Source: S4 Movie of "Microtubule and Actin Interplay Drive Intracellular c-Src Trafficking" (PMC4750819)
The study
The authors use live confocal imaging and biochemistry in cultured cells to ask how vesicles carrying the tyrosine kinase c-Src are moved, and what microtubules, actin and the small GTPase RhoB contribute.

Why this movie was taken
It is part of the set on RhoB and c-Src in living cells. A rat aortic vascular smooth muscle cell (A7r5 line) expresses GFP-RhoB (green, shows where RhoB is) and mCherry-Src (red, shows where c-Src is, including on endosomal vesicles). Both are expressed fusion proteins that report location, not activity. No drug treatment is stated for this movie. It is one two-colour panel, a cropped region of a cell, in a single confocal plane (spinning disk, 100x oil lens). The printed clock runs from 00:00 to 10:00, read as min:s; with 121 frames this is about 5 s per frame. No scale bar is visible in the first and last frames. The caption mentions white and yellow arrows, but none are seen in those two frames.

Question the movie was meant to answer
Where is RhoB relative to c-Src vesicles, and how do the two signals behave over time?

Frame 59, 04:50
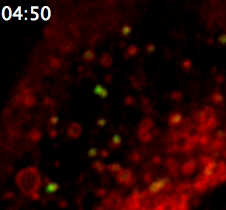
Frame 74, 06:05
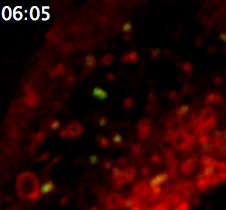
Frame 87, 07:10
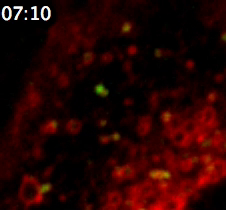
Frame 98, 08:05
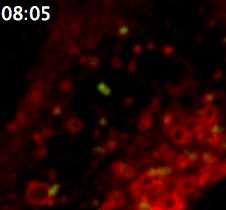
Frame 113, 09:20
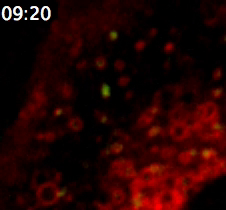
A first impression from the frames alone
One RhoB-Src carrier appears to make a fast outward run, turn round, and return slowly while keeping both proteins. Seen: a spot carrying both proteins appears at the pool's upper edge at about 04:30 and moves outward along the edge until about 05:25. It then reverses, creeps back past the rimmed endosome and heads into the sparse cytoplasm by 09:25. Its positions in consecutive sheets form a smooth path, so it is probably one carrier, although the notes treated it as several separate events. The outward leg covers more than half the return distance in about one minute, against about four minutes back. Inference: the two legs may use different forces, such as a motor run out and slow drag or retraction flow back. Keeping both proteins through a reversal would make this a stable mixed carrier rather than a transient overlap.

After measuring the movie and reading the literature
One RhoB–Src vesicle runs, reverses, and returns slowly
In one cell, one small vesicle carrying both RhoB and Src moves roughly 1.4 micrometres along the edge of the Src-rich zone in a minute, turns round and goes back over nearly the same path about three times more slowly, partly because it pauses, without visibly losing either protein.

This is one vesicle in one cell, and its cause is untested: microtubules, actin and motors are neither labelled nor perturbed in this movie.

The first reader suspected that several sightings at the edge of the Src-rich zone were one vesicle. The full-rate movie supports this. A green RhoB spot with red Src signal can be followed in every frame from 54 to 115, with a competing green peak nearby in only two. An independent tracker found the same path up to frame 83, then lost it as the spot dimmed. After frame 104 a branched shape, a second spot and a 7-pixel jump make identity weaker.

In 55 s the vesicle goes 34 pixels nearly straight. It takes about 165 s to return to where it began relative to a neighbouring endosome, a median 1.5 pixels from its outgoing path. Neighbours drift 11 to 16 pixels, mainly upward, while the vesicle returns left and down, so drift does not explain the reversal. Leg 1 is the fastest of 34 green tracks and exceeds shuffled steps. The green-to-red ratio stays at 0.21-0.33, favouring a shared carrier over chance overlap.

Three words need changing. 'Outward': the nucleus lies beyond the lower-right corner, so the first leg runs round it. 'Fast': at an estimated 0.04 µm per pixel it is about 0.025 µm/s, close to the paper's mean Src speed and below its mean RhoB speed, and below one reconstitution study's threshold for a run. 'Slow return': it is a turn, a run, a halt of about a minute and further runs, so part of the contrast comes from pausing.

The likeliest reading is ordinary bidirectional, pause-and-run movement on a cytoskeletal track. The retraced path suggests a microtubule; an actin push with recoil remains possible. Two different forces cannot be inferred.

The pattern is not common in what I counted. Excursions of 15 pixels or more with return occur in 2 of 34 tracks here, 1 of 58 in the RhoB-microtubule movie and 0 of 113 in the Src-microtubule movie. The one RhoB case returns only about half way, without drift correction.

The paper already says that Src and RhoB vesicles move both ways on microtubules and probably share vesicles. Its figure shows this movie only up to 4:15, just before the event, and plots no reversals. Reversing endosomes are well known. What is left as new is one dual-labelled example.

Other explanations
1. Bulk flow or drift carries the return (about 5%). Against: co-moving and raw return displacements agree (32.9 and 31.2 px), and during the return the spot moves left and down while neighbours drift up. For: neighbours do move, about 11 px for the rimmed endosome and up to about 16 px for the red endosome at left, and only one neighbour was used for subtraction; the last part (after f99) is the most exposed.
2. Switch between vesicles (about 10% for f54-99, about 30% after f104). For: abrupt appearance, dim frame 84 where the independent tracker broke, Y-shape at f107, jump at f110-111. Against: almost no competing green peaks, fairly steady green/red ratio.
3. Actin-comet push out, slow relaxation or tether recoil back (about 15%). For: the paper places RhoB on one side of Src vesicles to drive actin. Against: the return is saltatory and continues past the start. Untested: no actin label.
4. Different forces on the two legs (first reader): cannot be decided. Pausing explains part of the asymmetry; later runs reach 0.34-0.46 px/s, approaching leg 1.
5. Noise (<2%): the bright near-stationary spot jitters 0.92 px per frame; leg 1 exceeds shuffled steps.
6. Bleed-through or pool overlap (about 5%). Against: red moves with the spot into darker cytoplasm. For: near the pool red is only locally raised (82-92% of frames in some phases), and the red channel was not tracked alone.

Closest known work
NEAREST: PMC4750819 (opened in full): same cell type, same proteins, bidirectional movement of Src and of RhoB vesicles. Left as new: one dual-labelled carrier followed through a reversal with about 3:1 leg speeds.
PMC3167862 (opened, passages): GFP-Rab5 endosomes run, pause, change rate and occasionally reverse in HeLaM and RPE cells. Same kind of motion, far faster, no RhoB or Src.
PMC10662051 (opened, passages): vesicles with dynein and kinesin-3 show runs, pauses and reversals without regulators. Same pattern, in vitro, speeds of order 1 µm/s.
PMC12152665 (opened, passages): RhoB/Solo control of Src trafficking; passages read used photoconversion of a perinuclear Src pool, no single-carrier tracks.
PMC9452499 (not opened, abstract only): bidirectional lysosome transport by ARL8 effectors.

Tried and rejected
- Drift as sole cause: rejected, with the limits listed under rivals.
- Shuffled-step jitter: rejected for leg 1.
- Scale from the Fig 3A box (0.026 µm/px): rejected, because the box does not match the panel; replaced by spot-pattern matching, consistent with nominal optics at about 2.5x enlargement. Absolute speeds stay estimates.
- Spectrum: most power below about 0.2 cycles/px, consistent with enlargement of about 2.5-3 times.
- A check ended in an error after printing its main numbers and did not save the track, so a check failed; the population analysis was redone in a check.
- A common fast-out, slow-back pattern: not found (2/34, 1/58, 0/113 tracks with any excursion and return of 15 px or more). These counts are low bounds, because the tracker broke on dim frames, this carrier included.

